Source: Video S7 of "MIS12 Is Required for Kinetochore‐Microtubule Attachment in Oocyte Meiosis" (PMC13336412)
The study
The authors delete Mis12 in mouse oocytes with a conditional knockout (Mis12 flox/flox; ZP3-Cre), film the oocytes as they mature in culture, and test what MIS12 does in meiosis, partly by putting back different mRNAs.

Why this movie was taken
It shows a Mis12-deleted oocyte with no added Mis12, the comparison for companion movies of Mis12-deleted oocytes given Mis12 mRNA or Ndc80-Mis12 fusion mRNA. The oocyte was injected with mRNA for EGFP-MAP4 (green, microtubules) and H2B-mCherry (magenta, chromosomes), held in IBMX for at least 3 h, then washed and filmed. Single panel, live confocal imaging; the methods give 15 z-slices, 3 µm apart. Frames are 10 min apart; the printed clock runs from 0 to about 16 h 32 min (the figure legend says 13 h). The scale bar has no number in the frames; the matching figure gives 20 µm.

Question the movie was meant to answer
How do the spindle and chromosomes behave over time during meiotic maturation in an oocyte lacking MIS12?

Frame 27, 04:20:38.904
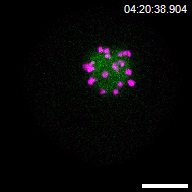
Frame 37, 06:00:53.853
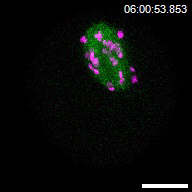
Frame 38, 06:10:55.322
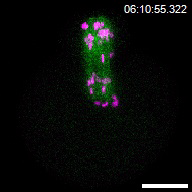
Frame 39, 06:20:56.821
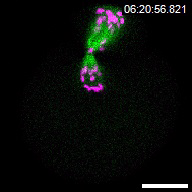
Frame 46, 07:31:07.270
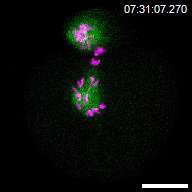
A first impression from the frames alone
Chromosome shape changes as the ball elongates, so the apparent late bipolarization may already be anaphase. At 5 h 30 min the chromosomes are mostly compact, rounded bodies around a nearly round microtubule mass. By 6 h 00 min many are thinner, drawn out along the new axis and apparently more finely divided. At 6 h 10 min they lie in two ragged groups inside a protruding spindle. The notes treat elongation as late bipolarization followed by anaphase. A single trigger would also fit: CDK1 falls and separase activates while the spindle is still apolar, homologues begin to part, and anaphase sliding creates the axis. If so, this oocyte never built a meiosis I metaphase spindle, and division did not require bipolarity. Shape and timing are seen; the order of causes is inferred. Projection and 10 min sampling could mimic the shape change.

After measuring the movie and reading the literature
Spindle elongates before chromosomes visibly split
In this one mouse egg lacking MIS12, the ball-shaped spindle starts stretching 30-50 minutes before the chromosomes visibly change shape and separate, which fits late spindle assembly followed quickly by early division better than one simultaneous event, although the molecular trigger was not measured.

The decisive test is missing: nothing here reports securin, cyclin B1 or depth, and no movie blocks APC/C. What follows concerns visible order, not cause.

Mouse oocytes first build a round microtubule ball and then stretch it into a two-poled spindle. The first reader proposed that in this Mis12-deleted oocyte stretching and division were one event, anaphase creating the axis.

The chromosome change is real. Between 5:50 and 6:00 bodies narrow (minor axis 6.32 ± 0.16 to 5.27 px) and peaks rise from 16.3 ± 0.8 to 20, with little change in total H2B. Anaphase had probably begun by 6:00. This exact signature is not universal: narrowing repeats only in Movie 2, and Movie 3 gives no clear signal.

Frames missing from the stills separate the events. The ball is round at 4:50-5:00 (1.03), already lengthening at 5:20 (1.21) and at 1.60 by 5:50. Elongation leads the visible change by 30-50 min; normal anaphase I lasts about 25 min. Over frames 33-35 chromosomes do not spread along the axis (5.7-5.8 um) while the mass grows from 23.2 to 26.5 um; the central-fifth H2B share reaches 0.51 at 5:50, then 0.06 at separation. One caution: at 5:50 bodies already crowd and merge in projection, which could hide early separation.

In 3 of 3 distinct Mis12-deleted oocytes opened, the mass is elongated (at least 1.2) for 40 min or more before visible separation. The degree varies. Movie 2 stretches from 1.25 to 2.05 with compact chromosomes, then changes and jumps to 2.96, but shows no central gathering. Movie 3 is only mildly oval, and its axis swings about 40 degrees as it elongates at anaphase, which favours the reader's idea for that oocyte. Movie 10 appears to repeat Movie 2's oocyte.

I judge late bipolarization overtaken by early anaphase the likelier account here (about 65%), one trigger about 18%, rotation of an end-on spindle about 12%.

The source paper reports bipolar but long meiosis I spindles, early polar bodies and a weakened checkpoint, without relative timing in the passages I read; its figures could not be opened. Premature anaphase elongation after MPS1 inhibition and division without stable bipolarity in Ndc80-deleted oocytes are already published. What is left is a timing detail in three oocytes; an APC/C block with a securin reporter would settle it.

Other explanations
1. One trigger: CDK1 fall and separase start while apolar, and anaphase sliding makes the axis (first reader). About 18%. For: continuous elongation in the main oocyte; in Movie 3 (1 of 3 mutants) the main elongation and a 40-degree axis change coincide with anaphase. Against: 30-50 min lag in the main oocyte and about 110 min in Movie 2; published control anaphase I lasts 25.4 min with elongation in the first 12.1 min; chromosomes do not spread along the axis at frames 33-35. A slow CDK1 decline before visible separation is not excluded.
2. A spindle already elongated along z rotates into the plane. About 12%. For: projected width stays near 18-19 um to frame 36; z-depth is unavailable. Against: axial chromatin spread holds at 5.7-5.9 um over frames 32-35 and then rises, where a belt turning edge-on should shrink. It does not exclude rotation of scattered chromosomes. Affine matching gave stretch factors near 1 for the main oocyte, so it did not confirm stretching of the chromosome array and cannot exclude rotation.
3. Focus, display or compression causes the shape change. About 5%. Against: area, peaks and width change together in the main oocyte while total H2B does not. For: total H2B is not stable everywhere (Movie 2 z -2.4 at its change; Movie 3 z +7.2 at frame 42), so depth or focus effects exist.

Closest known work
Nearest: PMC12214816 (opened, passages read). MPS1-inhibited mouse oocytes show premature anaphase spindle elongation, which the authors suspected could mask a bipolarization defect; blocking anaphase with proTAME revealed it. Same question; different perturbation, and it includes the APC/C block missing here.
PMC7253481 (opened, passages read). Ndc80-deleted oocytes reach anaphase I with securin degradation without a stable bipolar MI spindle (0 of 58). Dividing without stable MI bipolarity is therefore known. Its rule is 3D ratio above 1.2, smooth shape, for at least 1 h; by 2D ratio alone the main oocyte (40 min) would fail and Movies 2 and 3 (about 110 min) would pass. There the spindle mass shrinks at anaphase onset; here it grows.
PMC6168559 (opened, passages read): timing of normal anaphase I and membrane protrusion.
PMC12457643 (not opened, abstract only): KIF11 elongates a spherical spindle in oocytes.
PMC13336412: source paper, opened.
What is left as new: only the timing in Mis12-deleted oocytes, from three oocytes.

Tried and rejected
Withdrawn from my first draft: 'chromatin change in 4 of 4 oocytes'. With one measure across movies, narrowing repeats in one other oocyte and Movie 3 gives no clear signature (frame 41: area z +2.3, roundness z -2.1, concentration -0.5). Its change frame was chosen by eye.
Also withdrawn: central gathering as a general sign of bipolarization (absent in Movie 2).
Skeleton thickness: pixel-quantised, insensitive. Affine matching of chromosome peaks: stretch factors 0.94-1.10 on the long axis in the main oocyte, inconclusive. Peak counts undercount bivalents.
Movie 10 as a repeat: same clock times as Movie 2 and mean pixel difference 1.8 against 7.6-7.9 for unrelated movies.
Movies 4, 5, 6, 9 and 11 were not opened (limit of five).

